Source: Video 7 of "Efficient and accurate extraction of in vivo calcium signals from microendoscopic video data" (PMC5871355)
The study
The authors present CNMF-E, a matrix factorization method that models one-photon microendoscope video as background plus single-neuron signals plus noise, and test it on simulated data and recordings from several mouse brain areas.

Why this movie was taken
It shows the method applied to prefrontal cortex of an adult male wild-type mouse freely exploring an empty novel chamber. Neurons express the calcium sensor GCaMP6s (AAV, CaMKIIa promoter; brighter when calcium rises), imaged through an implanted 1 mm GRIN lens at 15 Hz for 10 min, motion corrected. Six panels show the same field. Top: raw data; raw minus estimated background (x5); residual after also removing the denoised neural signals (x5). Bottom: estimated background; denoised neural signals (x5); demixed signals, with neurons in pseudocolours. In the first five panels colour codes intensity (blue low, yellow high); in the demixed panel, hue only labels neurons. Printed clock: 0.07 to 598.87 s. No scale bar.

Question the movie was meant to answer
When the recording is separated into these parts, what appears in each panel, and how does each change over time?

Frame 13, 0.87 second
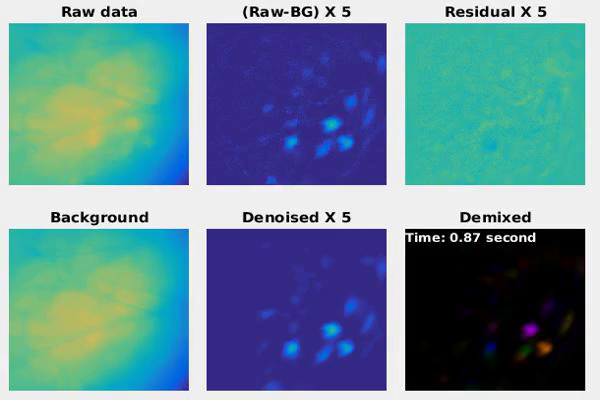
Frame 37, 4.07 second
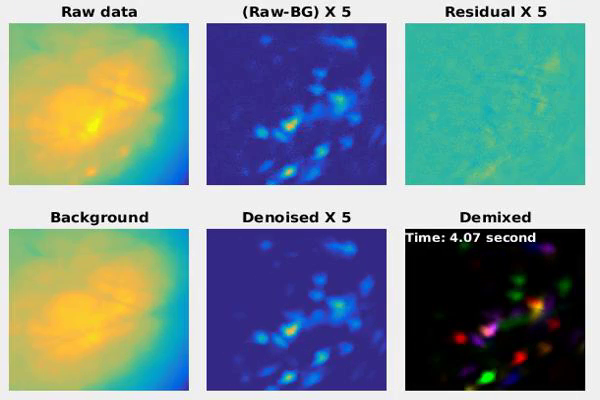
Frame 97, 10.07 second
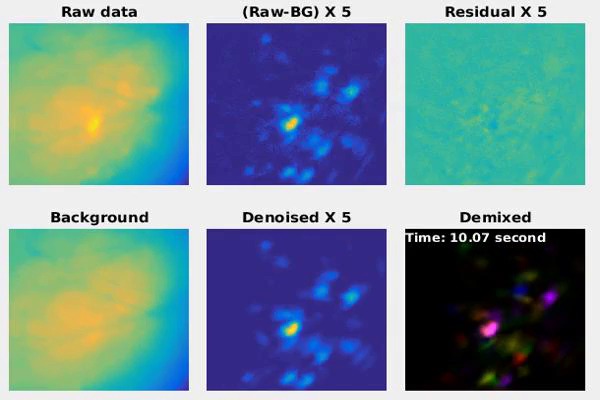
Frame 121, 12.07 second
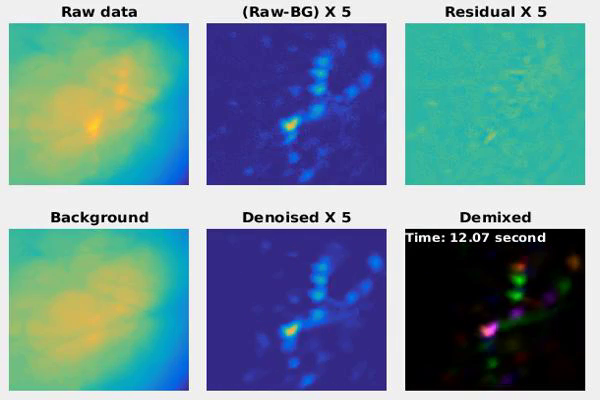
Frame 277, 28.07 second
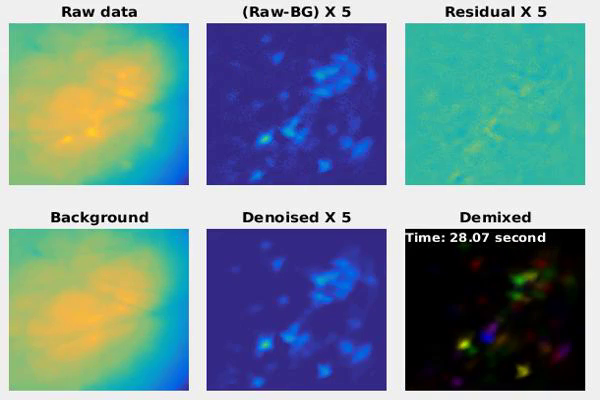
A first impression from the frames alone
The three largest glow steps come 200 s apart, each about 1-2 s after a segment boundary. Seen: the shared glow jumps near 2, 201 and 401 s and decays over seconds; the notes report no other step this large. At 15 Hz, 200 s is exactly 3000 frames, so file boundaries or restarted illumination are likely (inference). An instantaneous light restart would be expected at the boundary itself, yet the rise is delayed by roughly a second. LED warm-up, camera gain settling, or a brain response of the mouse to light or recording onset could each explain the delay.

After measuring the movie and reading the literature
Brain glow jumps at 0, 200 and 400 seconds
In a ten-minute film of one mouse's prefrontal cortex, the three biggest sudden rises in background glow all come within about two seconds after 0, 200 and 400 s, where separate recordings were probably joined, but whether the brain or the equipment caused the rises cannot be settled from the film.

Tests that would settle the cause (acquisition log, full-rate raw frames, a calcium-insensitive dye, independently timed light) could not be run. What follows is one mouse, one session, three events.

Seen: the three largest of 598 frame-to-frame rises in background glow fall at 0.87-2.07, 200.07-200.87 and 400.07-400.87 s (+0.170, +0.152, +0.118; next +0.078), decaying with time constants of about 5-7 s. Video 8, another rendering of the same recording, has its two largest one-second steps at 400 and 200 s. None of three independent recordings shows this. The reader's fixed delay of 1-2 s is wrong: the second and third rises are complete within 0.8 s of the first frame of their block, while the first has not begun at 0.87 s.

Inferred: 200 and 400 s are probably joins between separate recordings. The pattern of active neurons changes unusually sharply just before each rise (4th and 1st lowest correlation of 299 equal-lag steps), and 200 s is exactly 3000 frames. Spot retention does not stand out, however, and no image shift marks the joins. The Methods do not mention blocks.

Untested: the cause. A lamp restart or dye recovery should be brightest at once, yet all three blocks begin at ordinary brightness, with unequal delays. That makes a calcium surge in out-of-focus tissue slightly the best single account, at about 45%. The support is thin. Extracted neuron signal exceeds ordinary rises clearly in only one event of three; at 200 and 400 s, 7 and 18 of 30 ordinary rises were as large. I first read the uneven regional rise as evidence against lamp gain, but at 400 s it disappears with an earlier baseline, and ordinary rises vary as widely. The same neurons are not recruited each time. Lamp or camera settling (about 25%) and a mixture (about 15%) remain open; at 400 s the neuron signal is lower than pure gain predicts, while at 200 s it fits.

If it is neural, the trigger is unknown. Naive mouse prefrontal cortex barely responds to simple visual stimuli but does respond with movement (PMC9631115). Blue light in the brain reaches the retina less well than red (PMC4686123).

The paper neither reports nor plots the rises: Fig. 7 has no background trace, and the reporting form, read in full, is silent. The practical point concerns this recording only: ten "continuous" minutes probably contain two joins and three start-locked transients that anyone reusing the data should check.

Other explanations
1. LED, camera gain or automatic exposure settling at restart, about 25%. For: exact timing, rise maps follow brightness (r 0.81-0.92), neuron signal barely rises in 2 of 3 events. Against: ordinary first frames, unequal delay, 16-23% size. A pure gain also predicts neuron signal rising with background: at the 200 and 400 s peaks the denoised signal is 0.0147 and 0.0115, against 0.0152 and 0.0146 predicted. The 400 s shortfall is against pure gain; the 200 s value fits it.
2. Dark recovery of bleached dye, about 5% alone. For: decay over seconds. Against: 3 of 3 first frames are not the brightest; the slow-decline map is vessel-shaped and unlike the surges (r -0.02 to 0.20).
3. Movement, focus or haemodynamic change at start, about 10%. For: static image change at 200 s is at the 94th centile. Against: 49th centile at 400 s, no segment shift, map not vessel-shaped.
4. Mixture of calcium, gain and recovery, about 15%. For: the events differ; the first has neuron recruitment, the 400 s one is brief.
5. Chance timing of spontaneous surges, under 1%: the 3 largest of 598 steps all fall just after 0, 200 and 400 s.
Within the calcium reading, light onset, handling, a cue, movement and arousal cannot be told apart.

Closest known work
Nearest: PMC5871355 (source, opened): same recording, describes shared background fluctuation in general; does not mention timed surges.
PMC9631115 (opened): mouse prefrontal imaging and recording; naive mice show essentially no visually evoked spiking, but movement-related activity. Differs: head-fixed, screen stimuli. Argues mildly against a simple light-evoked response.
PMC4686123 (opened): light delivered in the brain can reach the mouse retina and affect behaviour; 473 nm is the weaker case and effects needed above about 1 mW. Differs: optogenetics, no prefrontal calcium.
PMC12068630 and PMC10362196 (opened, keyword passages only): miniscope protocols; nothing on block-start surges in the passages returned.
Left as new: only the timing of three surges in this one published recording. Ten searches found no description, but the search covers titles and abstracts, so start transients may be described in methods sections.

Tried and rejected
- Regional unevenness as proof against lamp gain: rejected. At 400 s it vanishes with an earlier baseline, and ordinary rises span 0.61-1.82. Stability to assumed black level does not rescue it.
- Neuron signal rising in all three events: rejected. An earlier measure (0.7-5 s after minus 6 s before) put all three above the 95th centile of ordinary rises, but it mixes in the frames before the join; measured from the last pre-rise frame it holds in 1 of 3.
- Same neurons recruited each time: not supported.
- Frame shift at joins: none. Static-image change: 94th and 49th centile, not decisive.
- Spot retention at joins: not extreme at 200 s, unmeasurable at 400 s.
- Finer timing: only every 10th file frame is available.
- Other recordings: no 200 s pattern in 3 of 3.

